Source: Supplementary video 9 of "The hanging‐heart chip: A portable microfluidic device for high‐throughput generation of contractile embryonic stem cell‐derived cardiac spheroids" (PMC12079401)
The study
The authors grow mouse embryonic D3 stem cells as three-dimensional spheroids (embryoid bodies) in medium without LIF, aiming at cardiac differentiation over 15 days. They compare three culture methods: their own microfluidic hanging-drop chip, conventional hanging drops, and a low-attachment 96-well plate.

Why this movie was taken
It is the low-attachment plate example in that comparison. About 600 cells were seeded per well in 200 µl of differentiation medium, which was replaced every 2 or 3 days. It is a single panel of unstained, transmitted-light colour video; no marker or dye is described, and no drug treatment is mentioned. The smaller objects around the spheroid are not identified by the paper. The methods give a camera rate of 25 frames per second for spheroid videos, so 101 frames would be about 4 s if none were dropped; no clock is printed. Day of culture and scale are not stated for this movie, and there is no scale bar.

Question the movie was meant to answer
Does a spheroid grown in a low-attachment plate show any movement of its own, and if so, where in it and with what timing?

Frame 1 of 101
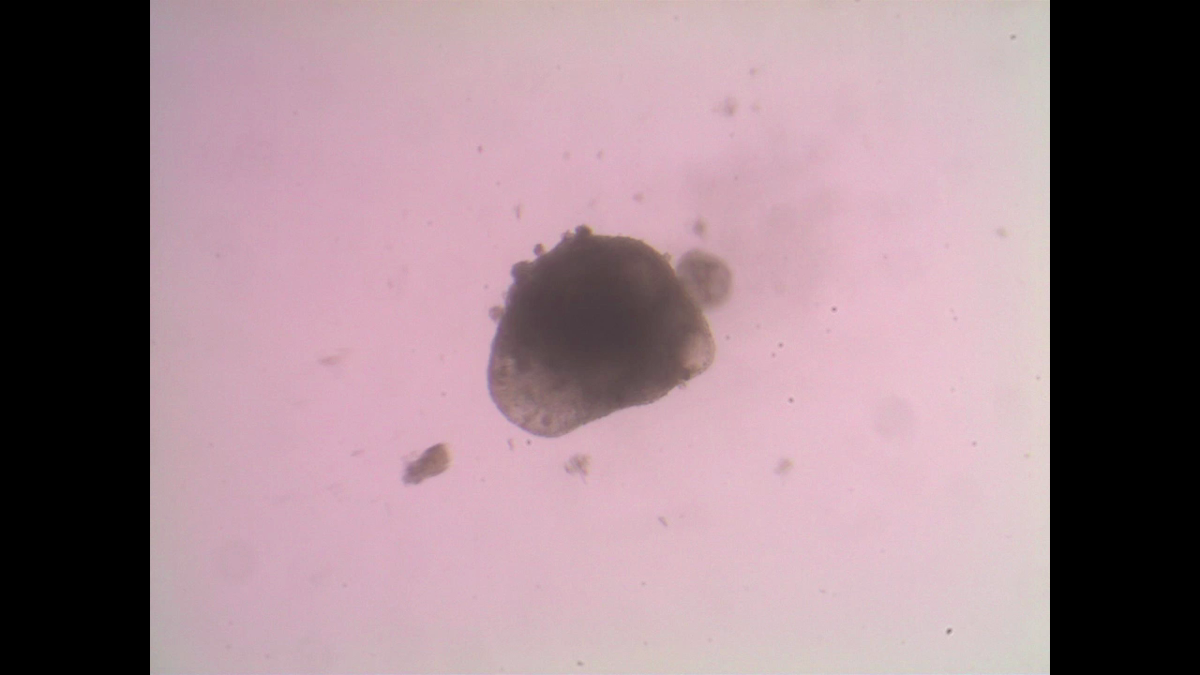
The tissue here is an embryoid body, a cluster of mouse embryonic stem cells that stick to each other because the well surface offers them no hold. Without LIF such cells leave pluripotency, and in other embryoid body work some become mesoderm and then cardiomyocytes. Those young heart cells fire spontaneously: each depolarization lets in calcium, sarcomeres shorten, and gap junctions pass the signal on, so a patch twitches together and tugs on its non-contracting neighbours. The movie asks whether this body does so, where, and how regularly; about 4 s would hold several beats at roughly one per second.

At this moment the body is well compacted but no longer a simple sphere. Its thick, cell-packed core blocks most of the light, while two paler lobes, a large one and a smaller one, bulge from the side away from the core's crown. These are thinner or looser tissue, possibly fluid-filled cysts under an epithelial rind, as the smooth outline suggests. Small round cells or cell clumps cling to the crown, probably shed or dying, and a separate rounded body, perhaps a smaller aggregate, lies against the flank. Unstained tissue cannot show which cells are cardiac, and one frame cannot reveal contraction.

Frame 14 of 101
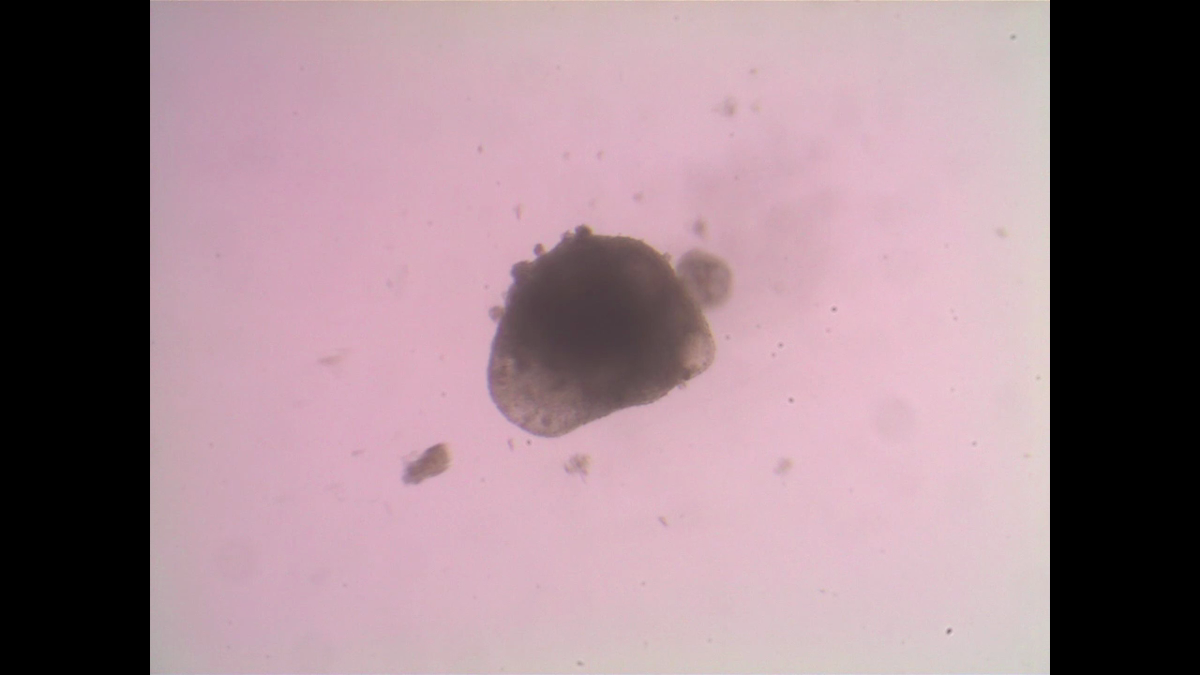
The embryoid body already beats, in one small place. The underside of the smaller pale lobe jumps outward and falls back on every second frame from frame 4 to frame 10, four times, with the excursion growing to about 0.3% of the body's width, and then rests from frame 11 to frame 14. A small cell stuck under that lobe rides along. The crown, the larger lobe and the nearby particles do not take part, so neither flow in the medium nor a shake of the well explains it, and the force must come from the body's own cells, probably a small patch of spontaneously depolarizing cardiomyocytes.

The resting position is the inward one, so the lobe bulges when the patch shortens. A thin-walled, perhaps fluid-filled lobe pushed or squeezed by contracting tissue next to it would do this, although which cells pull is a guess. Each twitch fills a single frame. At the stated camera rate that would mean some 12 beats per second, far above the 50 to 70 per minute reported for other mouse embryoid bodies (PMC5744947), so the stored frames are probably further apart than 0.04 s and no rate per minute should be read from them.

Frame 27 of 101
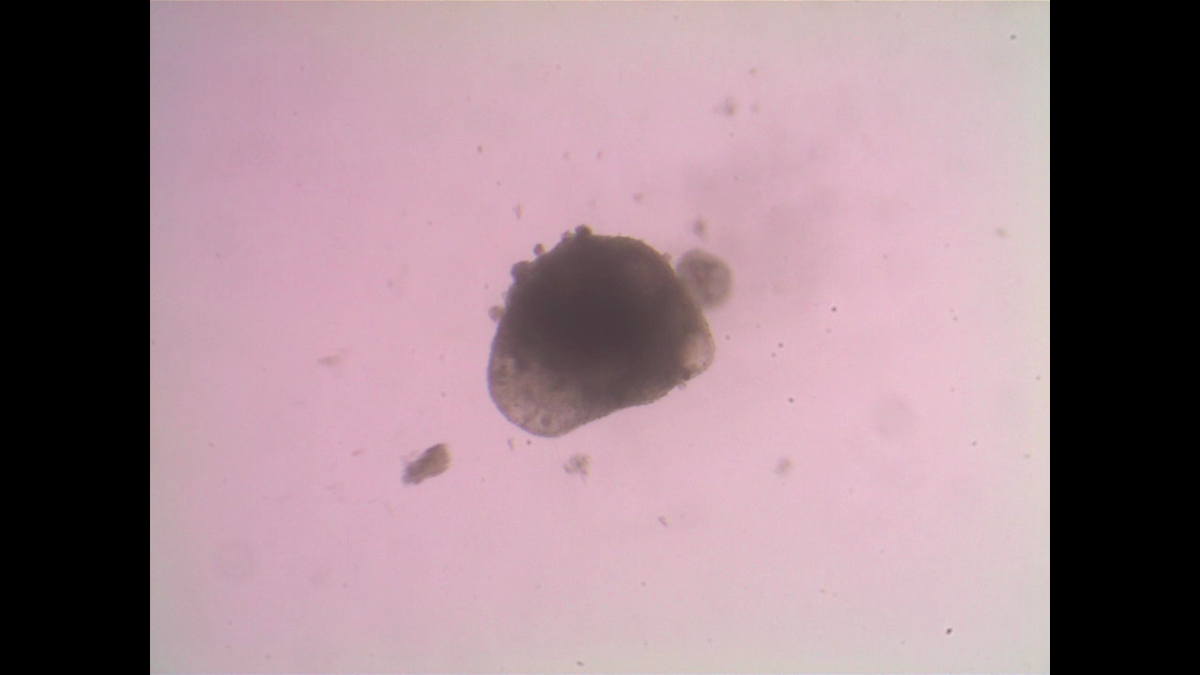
The contractile patch starts again after a rest. The smaller lobe sits still in frames 15 to 17, then bulges on frames 18, 20, 22, 24 and 26 and returns to the same inward position on each frame between. The bulge nearly doubles over these five beats, back to about 0.3% of the body's width, while the larger lobe, the crown and the free particles show no matching motion.

The return to one fixed resting position after each beat shows full relaxation, as expected when calcium is cleared from the cytosol between twitches. The rising height could mean stronger contraction as more coupled cells join. It could equally come from sampling: if the beat lasts about as long as the gap between stored frames, the camera catches it at different points on its rise and fall. The same doubt applies to the rest before it, which may be a true pause or a run of beats falling between frames.

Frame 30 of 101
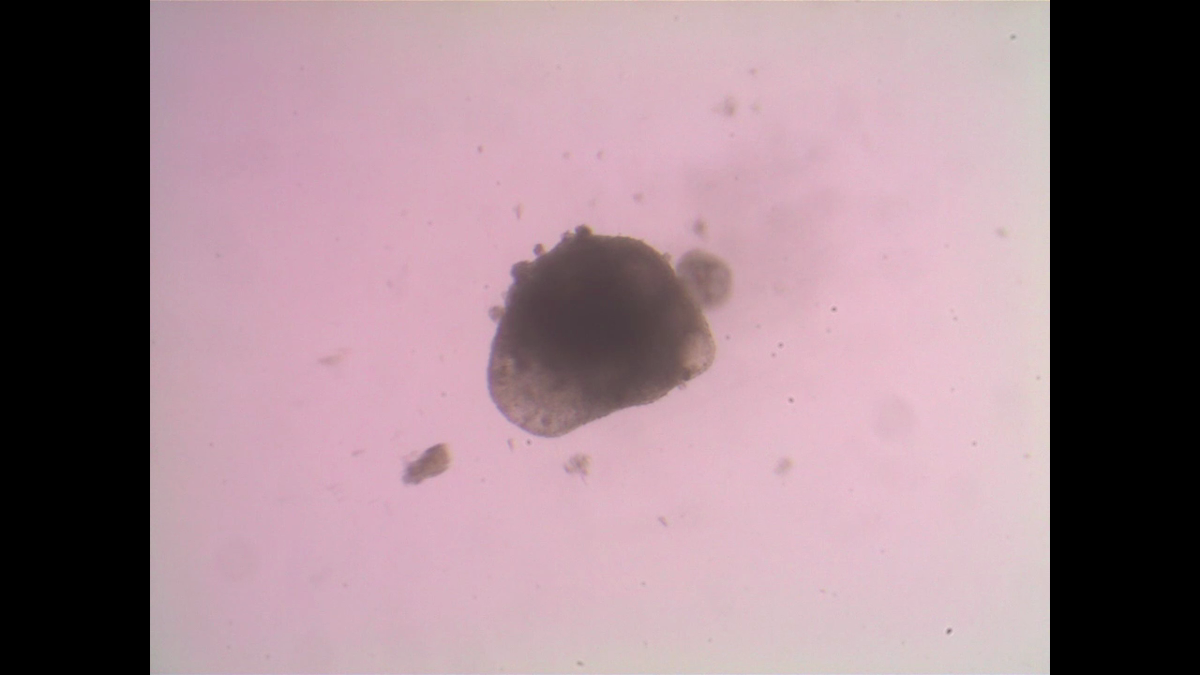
The patch keeps beating at the smaller lobe. The lobe is pushed out at frame 28, relaxes at frame 29 and is pushed out again, less far, at frame 30. The rest of the body, including the crown and the larger lobe, stays quiet, so the contraction does not spread as a visible wave through the whole tissue.

The spacing of one beat per two frames is unchanged, which points to a regular pacemaker driving a small group of coupled cells. The smaller second bulge may be a weaker twitch or one caught off its peak.

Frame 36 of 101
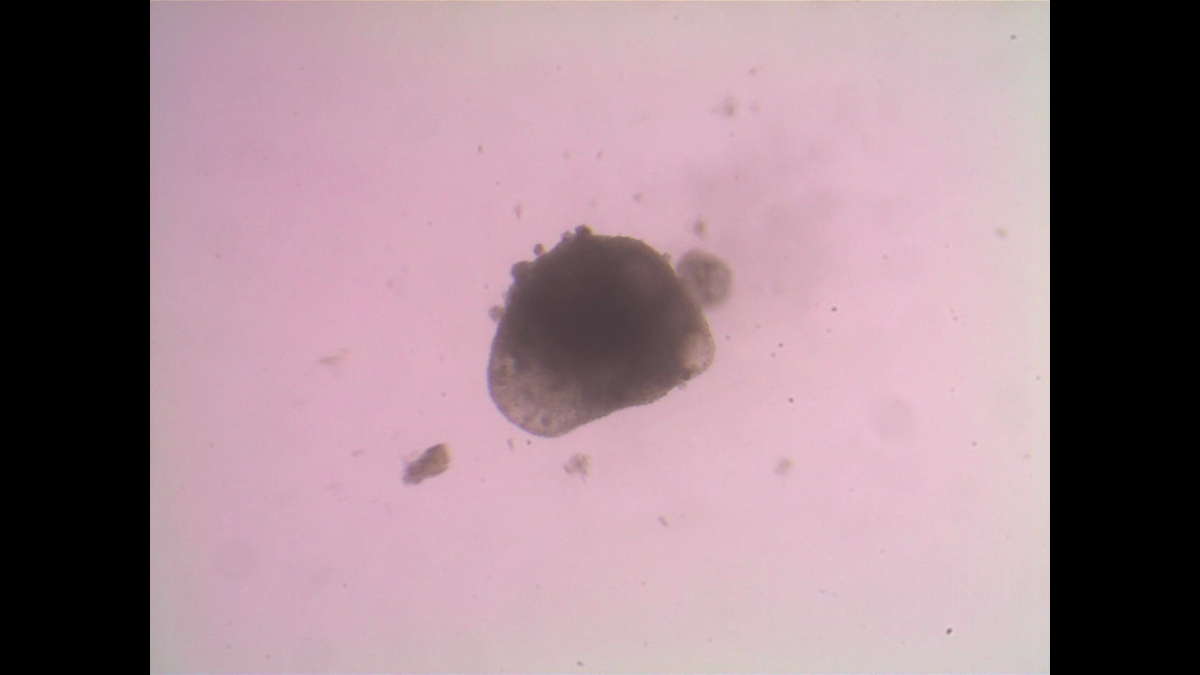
Beating of the smaller lobe continues but its visible size falls. The lobe bulges at frames 32 and 34 by roughly half of the earlier maximum, then only slightly at frame 36, with full return between. The larger lobe and crown remain uninvolved.

Because the beats keep their two-frame spacing while they shrink, the pacemaker has not obviously slowed. Either the patch is making less force, or the moments of recording are sliding off the peak of each twitch into the relaxed phase. The movie cannot tell these apart at this frame spacing.

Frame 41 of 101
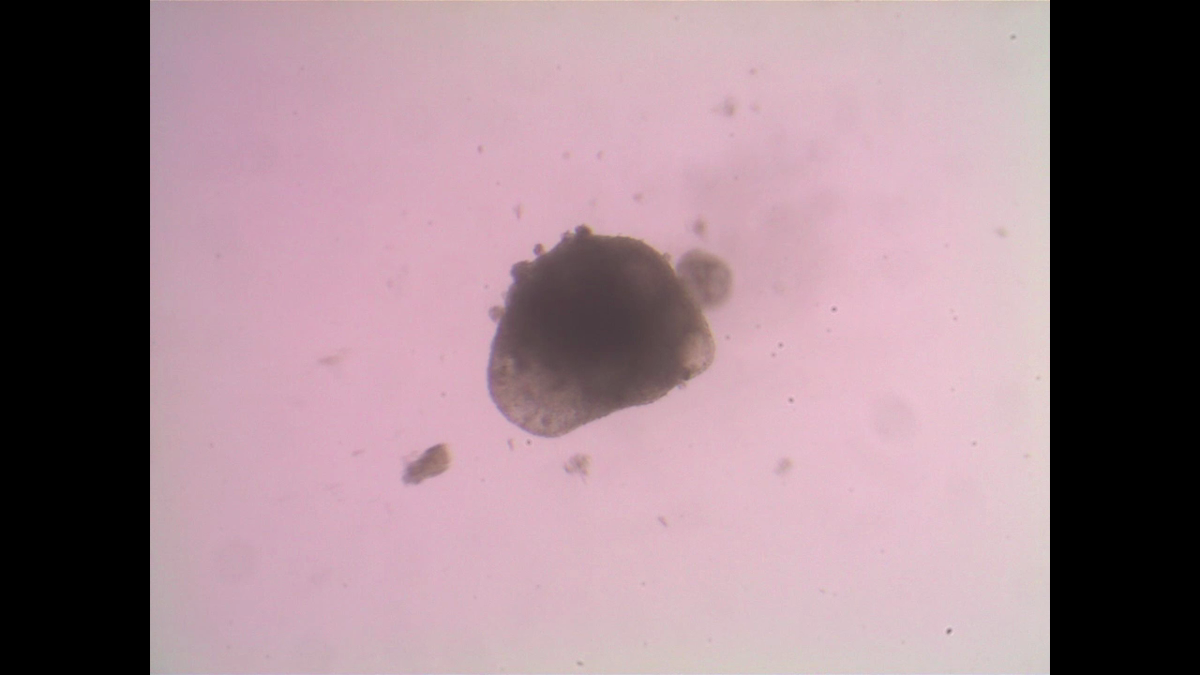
The contractions seen at the smaller lobe die away. Only faint outward shifts remain at frames 38 and 40, about a fifth or less of the largest beats, and the lobe ends the interval at its relaxed, inward position. The larger lobe and crown still show no motion of their own.

The faint remnants keep the earlier two-frame rhythm, so the train fades rather than stopping abruptly. A loss of force could do this, but so could continued beating that increasingly falls between recorded moments.

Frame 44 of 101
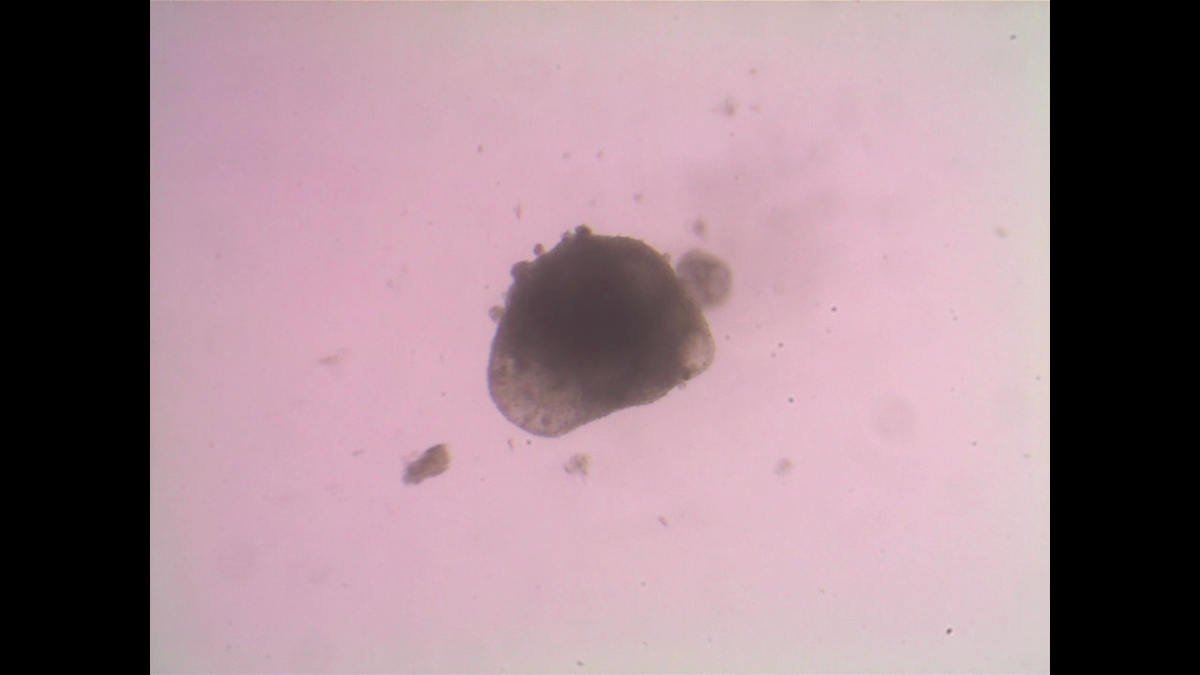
The smaller lobe is now still in its relaxed position, and so is the rest of the body. The patch that moved it is therefore relaxed at each recorded moment.

Three frames would have held at least one beat at the earlier spacing of one per two frames. Either the pacemaker has paused, or its twitches now fall between the stored frames; the stillness alone does not choose.

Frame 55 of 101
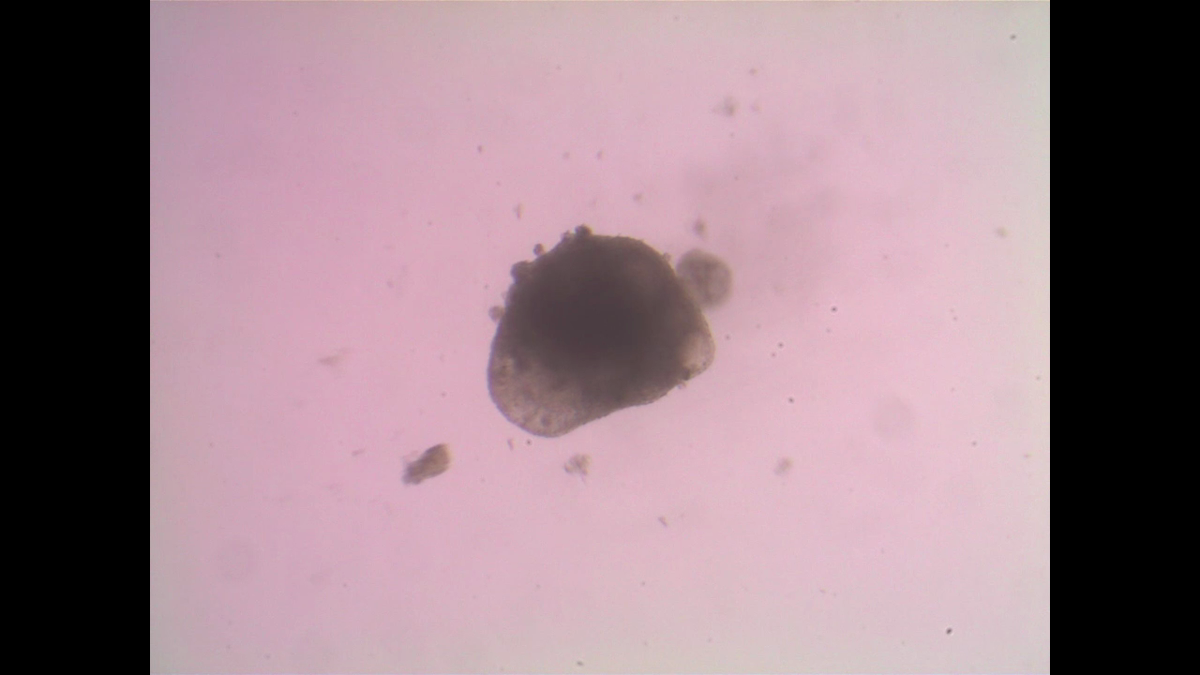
The embryoid body stays at rest for eleven frames, with the smaller lobe held at its relaxed, inward position. At the earlier spacing about five beats would have fallen here, and none of that size appears at the lobe, the crown or the larger lobe.

Heart cells that have already moved this lobe cannot be absent, so the open choice is about timing. In a true pause the pacemaker cells would be failing to reach threshold, as in intermittent beating. Alternatively the rhythm and the frame spacing have come into step, so that each frame catches the relaxed phase, as a strobe freezes a turning wheel.

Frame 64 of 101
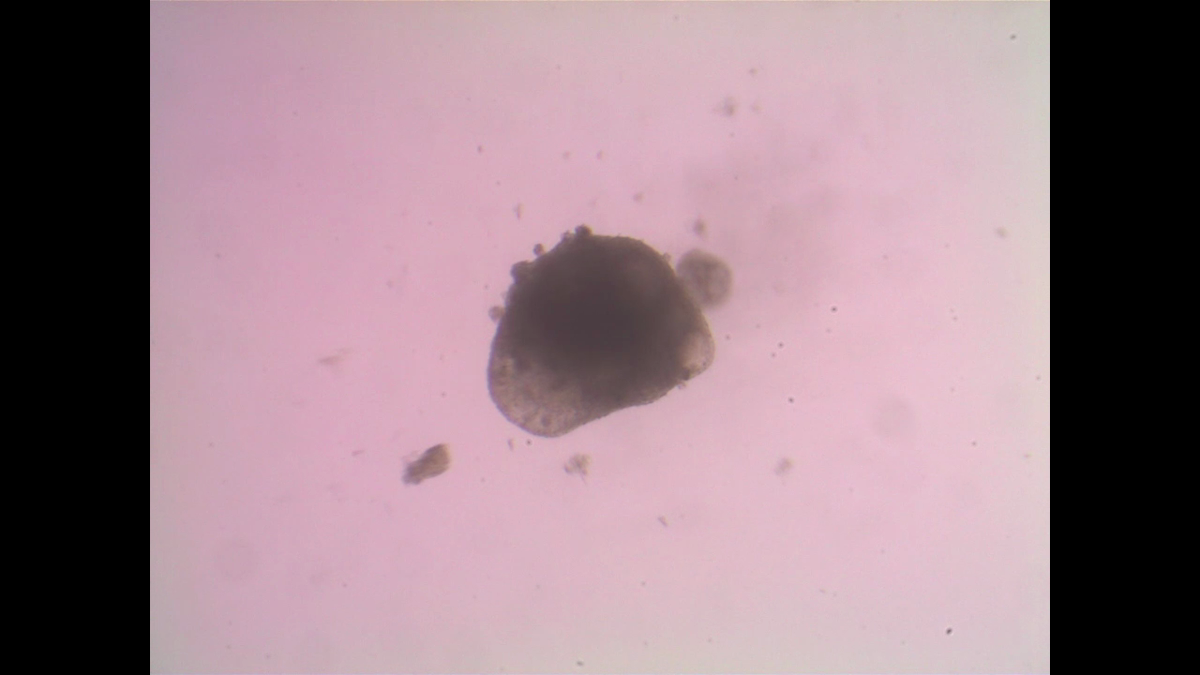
The smaller lobe remains relaxed and the rest of the body is quiet through nine more frames. The contractile patch next to it has now shown no twitch for longer than either earlier run of beats lasted.

A pause in the pacemaker and beats hidden between frames both remain possible. A calcium dye or a faster recording would separate them, because hidden beats would still show calcium transients.

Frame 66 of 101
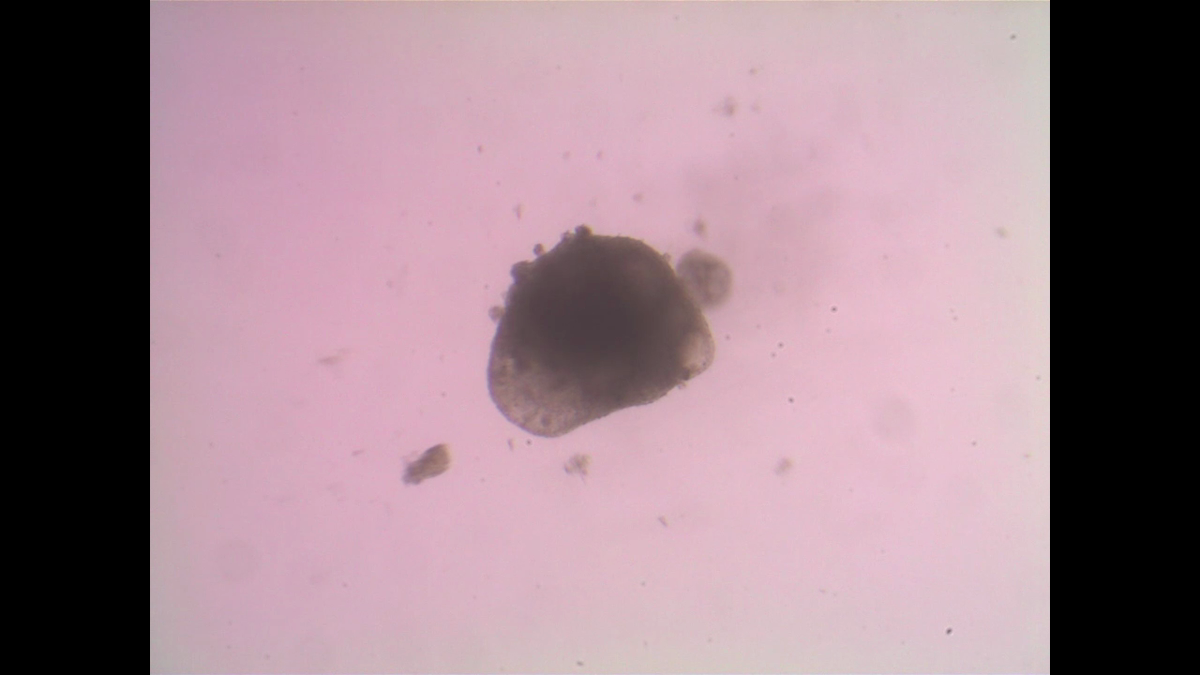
The smaller lobe stays relaxed across these two frames, and no other part of the body moves. One beat would have been expected at the earlier spacing, so the quiet phase continues, with a paused pacemaker and beats falling between frames still both possible.

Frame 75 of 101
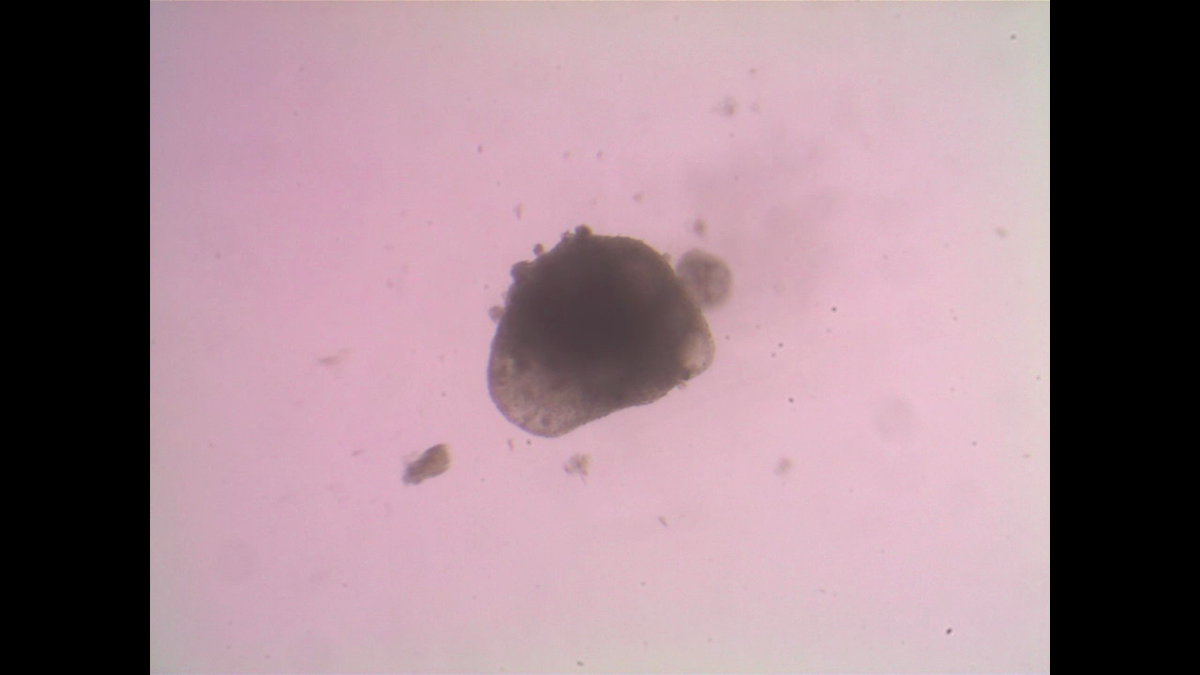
The body remains quiet for nine more frames. The smaller lobe holds its relaxed position, the larger lobe with its dark spots does not deform, and the crown stays fixed.

The larger lobe has never moved with the beats, even when the smaller one did. The contractile patch is therefore probably small and close to the smaller lobe, or else the dense core between the lobes absorbs its pull. The present stillness still fits either a pause or beats missed between frames.

